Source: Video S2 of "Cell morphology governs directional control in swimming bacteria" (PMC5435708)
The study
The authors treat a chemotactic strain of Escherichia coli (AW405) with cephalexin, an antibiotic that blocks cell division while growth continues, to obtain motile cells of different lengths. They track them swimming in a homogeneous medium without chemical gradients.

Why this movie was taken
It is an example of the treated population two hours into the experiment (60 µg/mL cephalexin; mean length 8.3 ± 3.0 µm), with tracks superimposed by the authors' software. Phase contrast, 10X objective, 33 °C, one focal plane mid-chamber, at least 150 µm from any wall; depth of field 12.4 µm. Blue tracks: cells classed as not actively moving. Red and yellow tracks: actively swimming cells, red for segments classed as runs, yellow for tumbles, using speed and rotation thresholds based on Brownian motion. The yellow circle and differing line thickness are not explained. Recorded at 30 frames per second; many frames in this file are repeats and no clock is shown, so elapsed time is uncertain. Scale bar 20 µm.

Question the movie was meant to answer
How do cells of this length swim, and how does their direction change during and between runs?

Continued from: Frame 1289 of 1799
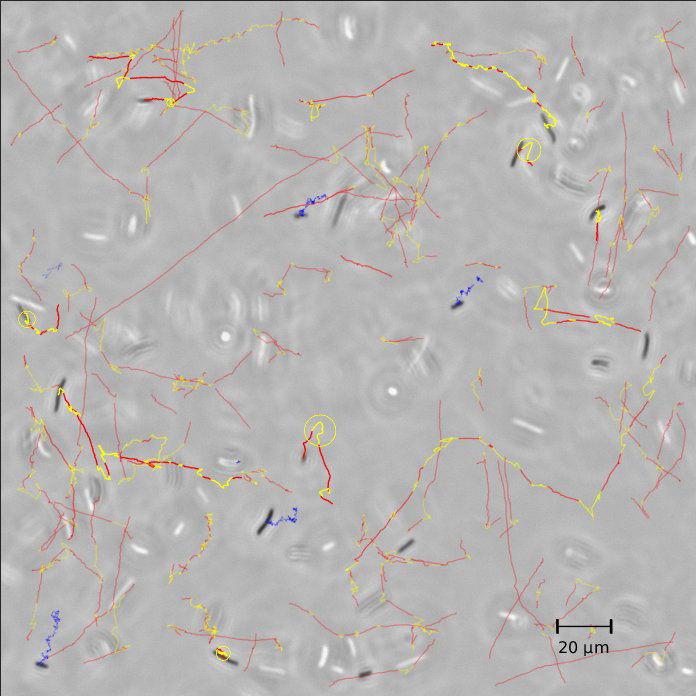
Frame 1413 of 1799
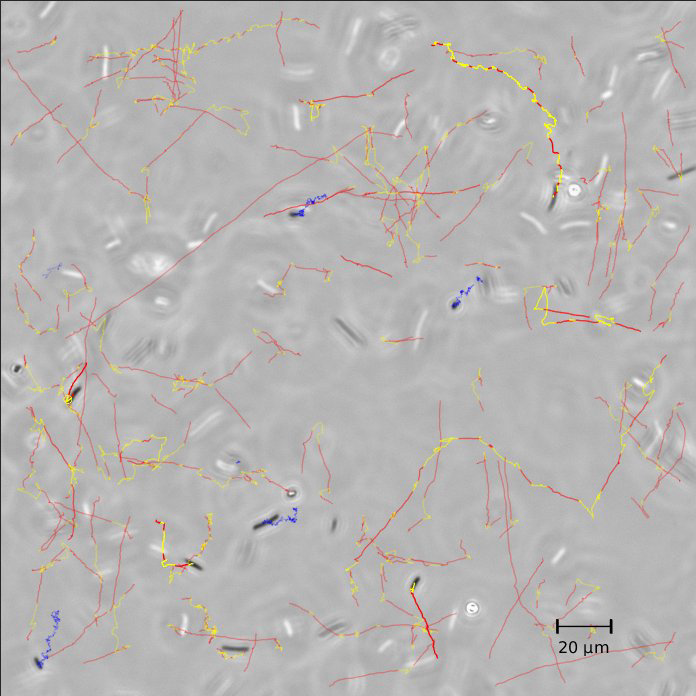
The filaments keep reorienting in three dimensions, and a tumble can still redirect a long body. The left-of-centre filament swings from upright to crosswise as its path curves, then its track stops. A cell seen nearly end-on appears there soon afterwards and lengthens into a run of about 15 µm, roughly back the way it came, before tumbling. It is probably the same cell, tipped in depth.

A newcomer at lower left travels about 15 µm along its upright axis while scored mostly as tumbling, then its body swings through most of a right angle and its heading follows. The filament near top right does the opposite, running about 47 µm with one barely deflecting tumble. The top-right creeper gains some 25 µm, now including short scored runs, so its thrust may be becoming better coordinated.

The elongated non-swimmer turns about 30° further from upright toward crosswise, mostly late and without translating. A slow swing of this size, after others in both senses, is about what Brownian rotation would give.

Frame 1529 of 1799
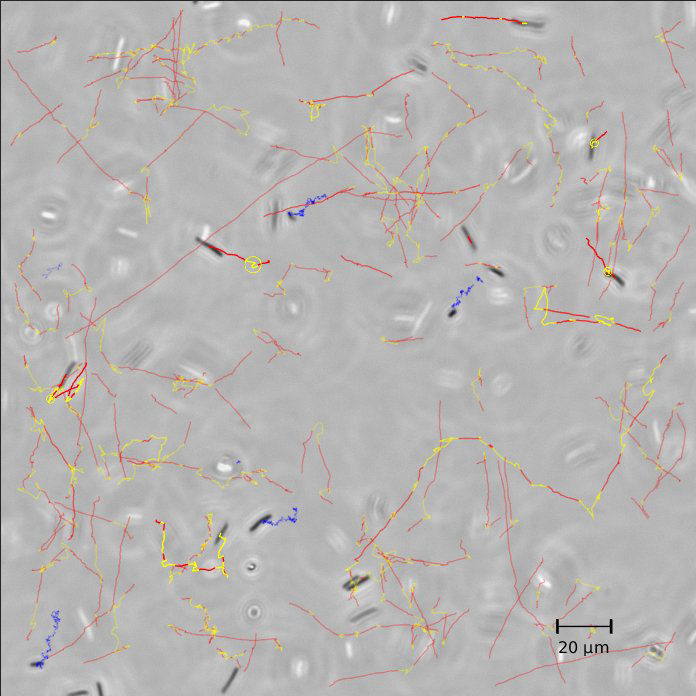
The filaments keep combining persistent runs with reversals that do not turn the body around. At far left, one cell goes back and forth several times within about 15 µm while its body stays obliquely aligned, so thrust is probably passing between flagella pushing toward opposite poles. The lower-centre runner backs down about 10 µm from its tumble, swings its body through crosswise, and only then runs again, about 25 µm; a further tumble sends it obliquely downward with its body nearer crosswise. A neighbour runs about 15 µm, scores the briefest of tumbles and swims almost straight back before tipping end-on. The lower-left filament instead swings from crosswise to upright and follows its new axis for about 15 µm, mostly scored as tumbling.

Newcomers at top and upper centre run about 30 and 25 µm, barely deflected by brief tumbles.

Near the former creeper, whose track stops beside other cells, a strongly curved filament later appears straight, then a straight one, probably the same cell, runs obliquely. Flagellar forces may have flexed it, but a permanently bent body rolling about its axis could look the same, so my earlier flexing readings are equally uncertain. The four tracked non-swimmers shift by about 2 µm or less.

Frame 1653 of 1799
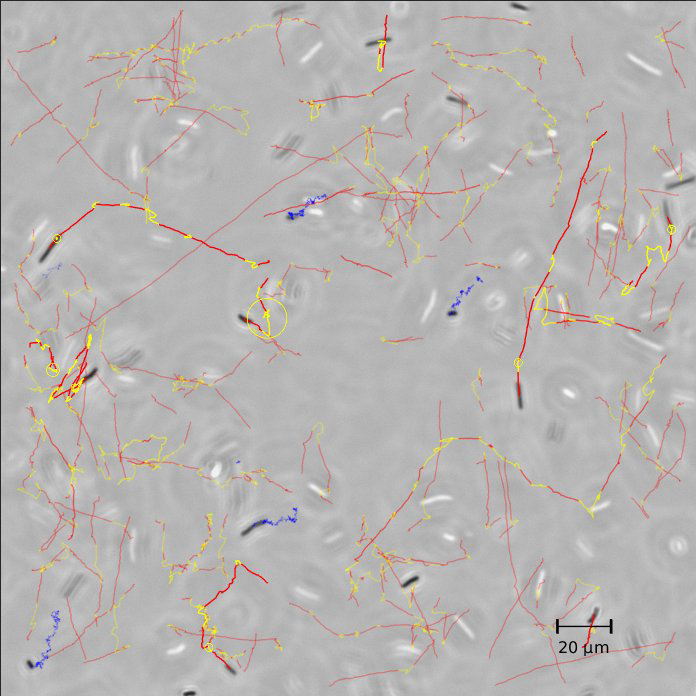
The filaments again show that a tumble can cost little direction or redirect the body, and one course change builds up over several steps. The upper-right cell runs about 100 µm downward; two brief tumbles barely deflect it as its path bends gently, so its bundle probably stayed largely intact.

The filament left of centre covers about 70 µm, but a loose tumble and then a brief one swing its body from oblique to crosswise to steeply downward. Its heading follows each swing, as expected if the same end keeps leading.

The newcomer at the top runs in about 20 µm, then backs up its own line while scored as tumbling, and its body swings crosswise only later. Reversed thrust therefore seems to precede body rotation. The far-left shuttler widens its range from about 15 to 27 µm, as if each opposed flagellar group now prevails for longer.

Near the right edge, another filament zigzags through a long tumble before running upward. The non-swimmers keep creeping toward the lower left, by up to about 3.5 µm.

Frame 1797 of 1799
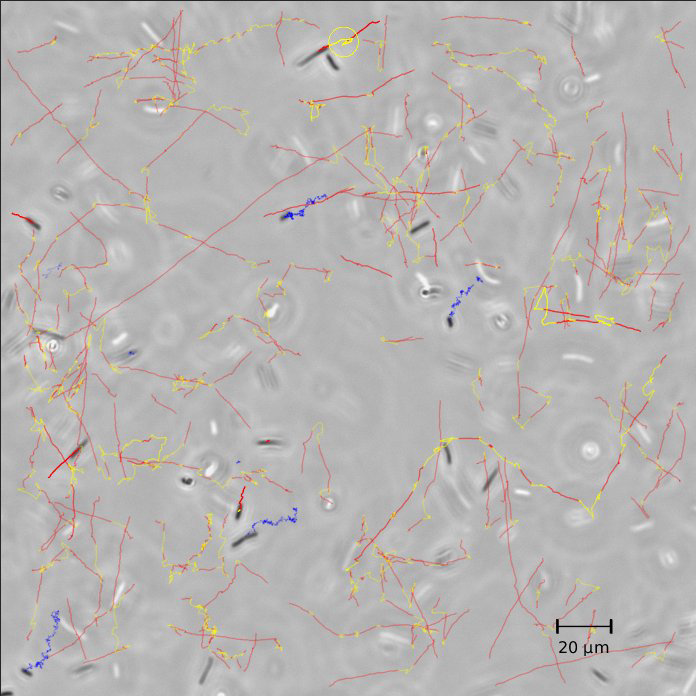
The filaments are still swimming and reorienting as the recording ends, and a heading can reverse with or without the body turning round. The upper-right long runner tumbles and swings from upright through crosswise to an oblique line, leaving up and back by roughly 130°. The same end probably leads. A second tumble sends it across its old path before it blurs out of focus.

A newcomer above uses both routes: its body swings from upright to crosswise, then it backs up for almost 20 µm still lying crosswise, probably re-bundling toward the opposite pole. A long newcomer at the top instead passes through its tumble barely deflected, so part of its bundle probably kept pushing.

The four tracked non-swimmers have ended about 16-22 µm from where they began, all toward the lower left, and two more that stayed blurred below or above the focal plane have shifted the same way. Independent Brownian motion would scatter them, so slow bulk flow or stage drift probably contributes. Swimmers cover that distance within tens of frames, so this hardly affects their turns.

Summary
Cephalexin blocks septation while the side walls keep growing, so these *E. coli* become filaments. In other work, counterclockwise flagella bundle and push a run, while clockwise motors loosen the bundle and cause a tumble; one or several flagella may take part [PMC3917375]. Flagella are invisible here, so their roles are inferred.

Long cells swam and reoriented from the first tracks to frame 1797. Times are frame numbers. At 30 file frames per second the longest runner would swim about 32 µm/s, so the file probably plays close to real time.
- By frame 229, one cell had crossed about 70 µm almost straight.
- From frame 345, some filaments swung the body onto a new heading, while others retraced their path with little rotation.
- From frames 229 to 717, one advanced along its axis although scored mostly as tumbling.
- By frame 1193, another had covered about 137 µm before its first scored tumble, then turned about 120°, tipping through depth.
- Between frames 1413 and 1653, a cell shuttled back and forth along one line.

Four tracked cells, and two more that stayed blurred, never swam actively. The four ended 16-22 µm away, all toward the lower left, probably through slow flow or stage drift.

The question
Partly answered. Filaments of this length swim in long, straight or gently curved runs (frames 229, 1081, 1193, 1653), and body and heading usually stay aligned within them. Between runs, three outcomes recur: little deflection (801, 1653), a body swing that the heading follows (905, 1289, 1653), and a sharp turn or near-reversal with limited body rotation, after which the trailing end leads (345, 717, 905, 945). Tumbling therefore still redirects long cells, but body and heading need not turn together.

The paper's control movie, with cells about 3 µm long, shows tumbles mostly as brief dots at the corners of tracks. Scored tumbles make up about a fifth of the drawn swimming tracks there, against about half here. That fits slower or less complete reorientation of long bodies, but it compares single movies, and tumble labels depend on thresholds. The movie cannot give the turning-angle distribution or length dependence: tracks are cut short by the thin focal layer, and tilt disguises length.

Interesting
1. Near-reversals without a body flip (frames 345, 905, 945, 1529) suggest re-bundling toward the opposite pole, letting long cells reverse without paying the rotational drag. In other work, labelled flagella of jammed *E. coli* moved from one end of the body to the other and re-bundled there [PMC7326100]. The leading-end swap is fairly secure where the cell stays flat, its flagellar cause only probable. Test: label flagella and one pole, and film bundles through tumbles.

2. Some filaments advance through long scored tumbles (frames 229-717; 1081-1413). Perhaps only some motors switch, leaving residual thrust. Confidence is moderate, since low speed or wobble could also trigger the score. Test: image flagella with a CheY-P reporter, and compare Δ*cheY* filaments, whose motors should rarely switch.

3. The elongated non-swimmer, about 12 µm long, tilted about 45° between frames 865 and 967, swung back to upright by 1081, then tilted about 64° by 1413. No sense of rotation lasted, and its overall wandering is of the order expected from Brownian rotation. Only the swing at frames 904-946 was unusually fast, about three times its usual wander, and an out-of-focus swimmer then passed its end. Stirring by neighbours is therefore a better guess than weak motors, with low confidence. Test: compare paralysed (Δ*motA*) filaments, alone and among swimmers, after subtracting the common drift.

